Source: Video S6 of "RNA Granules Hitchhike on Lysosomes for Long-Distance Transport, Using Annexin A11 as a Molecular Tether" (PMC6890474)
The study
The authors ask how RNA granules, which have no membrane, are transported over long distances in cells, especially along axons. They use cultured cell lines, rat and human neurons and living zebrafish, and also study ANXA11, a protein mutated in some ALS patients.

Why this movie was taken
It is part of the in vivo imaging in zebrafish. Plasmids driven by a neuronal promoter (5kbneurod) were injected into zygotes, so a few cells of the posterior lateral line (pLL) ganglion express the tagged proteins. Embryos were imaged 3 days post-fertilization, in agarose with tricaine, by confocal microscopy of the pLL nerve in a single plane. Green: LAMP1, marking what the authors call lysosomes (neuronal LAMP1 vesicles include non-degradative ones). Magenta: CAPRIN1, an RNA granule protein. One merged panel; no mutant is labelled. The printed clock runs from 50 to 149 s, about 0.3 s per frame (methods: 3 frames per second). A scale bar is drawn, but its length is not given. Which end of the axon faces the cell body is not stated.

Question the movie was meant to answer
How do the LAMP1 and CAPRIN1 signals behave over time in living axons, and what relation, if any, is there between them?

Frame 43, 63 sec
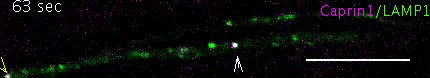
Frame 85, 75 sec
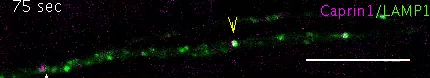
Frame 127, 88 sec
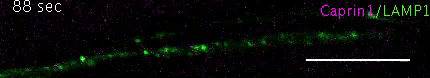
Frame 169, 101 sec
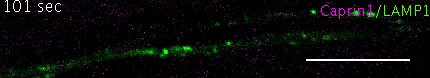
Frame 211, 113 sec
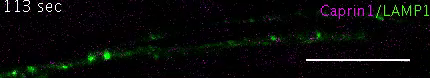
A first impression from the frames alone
CAPRIN1 granules ride with a minority of LAMP1 vesicles in both directions, sharing runs, slowings and restarts. Frames show two oppositely moving marked pairs crossing at about 69 s (frames 43-100), then a later outward pair, its follower and an inbound pair (frames 228-331). Both signals start, slow and resume together, while most LAMP1 vesicles carry no clear CAPRIN1. Chance overlap in a narrow axon does not easily give repeated shared pauses in both directions. Known: a membrane-free granule has no membrane on which to recruit motors as vesicles do. Inference: the granule hitchhikes on a LAMP1 organelle and can use either motor direction. The movie cannot identify the tether or show that it is needed.

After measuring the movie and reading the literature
RNA granules travel together with lysosome-like vesicles
In one nerve of a living zebrafish, five RNA-granule spots each ran with a LAMP1 vesicle, three one way and two the other, and shared its speed changes wherever both colours were in focus; this is the paper's own headline result, plotted in its Figure 7F.

What could not be tested comes first. The movie has no single-label control, so leak of CAPRIN1 into the LAMP1 channel is not excluded, and it has no perturbation, so it cannot show what pulls the granules.

Axons must move RNA granules, which have no membrane. The first reader saw CAPRIN1 granules riding with a minority of LAMP1 vesicles both ways and sharing pauses. I followed five double-labelled runs chosen from the kymograph, three outbound and two inbound. In 5 of 5, where both colours are sharp (195 of 362 frames), the channels step together at r = 0.95-0.99 and stay within 0.4-0.5 px rms. Time-shifted controls reach at most 0.54 at their 95th percentile, and a LAMP1 vesicle running alongside gives 0.07. Chance overlap is excluded for these runs.

Some measurements cut the other way. Over whole runs r is only 0.41-0.74, because the trackers jump between vesicles in blurred or crowded stretches. LAMP1-only vesicles also gave 0.53-0.85 through leak-like signal, though with 2.0-3.3 px scatter. So correlation alone is not proof. Two checks help: the runs carry 0.49-1.21 of CAPRIN1 per LAMP1 against 0.167 elsewhere, and their colour shift (-0.57 to -0.84 px) differs from that of LAMP1-only spots (-0.27 px). The faint inbound pair is least certain. CAPRIN1-only spots are nearly absent (2%), which fits coupling but also reverse leak; a LAMP1/CAPRIN1 ratio that changes with blur and between runs argues against a fixed leak.

One tempting extra fails. The bright inbound granule turns magenta after passing a large vesicle, but all three bright runs blur and lose LAMP1 signal in the same stretch, whichever way they travel. Focus is likelier than shedding.

Co-movement as a unit is seen. That the vesicle pulls the granule is inferred from the paper: blocking motors stops granule transport and mutant ANXA11 reduces co-trafficking. Docked and enclosed granules cannot be separated here.

In other movies, S4 (rat, G3BP1) repeats it (r 0.85); S5 is weaker (0.34) but confounded; S7 has no LAMP1. Fig 7F plots this same pair, and text and legend state the conclusion. 'Minority' matches the text and Fig S1M, although Fig S7E gives 0.4-0.5 of moving LAMP1 vesicles in fish. Related co-transport is known for endosomes and for LAMP1 vesicles in human neurons. The finding is already in the source paper.

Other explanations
1) Chance overlap in a narrow bundle: rejected for these five runs (<0.02) by the neighbour (r 0.07) and time-shift controls. 2) LAMP1 leak into the CAPRIN1 channel: leak-like signal exists (~0.17) and can itself give step r 0.53-0.85. It cannot make W, Y1 or Y2 (ratio ~1), and the colour shift speaks against it for all five. In2 remains weakest. 0.03 for bright runs, 0.1 for In2. 3) CAPRIN1 leak into the LAMP1 channel, or broad-spectrum autofluorescence: NOT excluded. For: G/M is a near-constant 0.8-1.1 in the bright runs in focus, and CAPRIN1-only spots are almost absent. Against: G/M falls to 0.25-0.5 when blurred and is 1.3-3 in F and In2, so no one fixed linear leak fits; display clipping could bend this. S7 has CAPRIN1 runs without green, but its green is another protein. About 0.1. 4) CAPRIN1 inside LAMP1 organelles (degradative cargo): it would also co-move; unresolvable here; about 0.2, overlapping with the main reading. 5) W sheds its vesicle at frames 72-80: Y1 and Y2 fade in the same stretch, so focus is preferred; about 0.05. 6) A granule with its own motors keeping pace: <0.03.

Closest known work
Nearest: PMC6890474 (opened), the source: same movie, same conclusion, plus perturbations; what is left as new is only the step-by-step correlation. PMC6333918 (opened, passages): RNA granules with Rab5a/Rab7a endosomes in retinal ganglion cell axons, with kymographs; markers differ, and the RNA-binding-protein and ribosome pairs described were mostly static or oscillatory. PMC11156585 (opened, passages): mRNAs co-move with LAMP1 in human i3Neuron axons and need BORC; cultured cells. Not opened, search results only: PMC9249222 (Rrm4 endosomal mRNA transport in a fungus), PMC12706091 (annexin A7 couples TIA1 granules to dynein).

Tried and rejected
Loss of LAMP1 from W after overtaking, and LAMP1 gain by Y2 at ~256: all three bright runs blur and fade in the same stretch, so focus is likelier. CAPRIN1 leading or trailing: the colour shift is -0.5 to -0.85 px in image x for both directions, so it is not polarity or acquisition lag. CAPRIN1-only movers at x>150: 2% of detections; this null is not proof of coupling because CAPRIN1 leak into green would give it too. Step correlation as a stand-alone proof: rejected, since LAMP1-only vesicles gave up to 0.85 through crosstalk. Whole-run tracks: unreliable in crowded or blurred stretches (r 0.41-0.74).

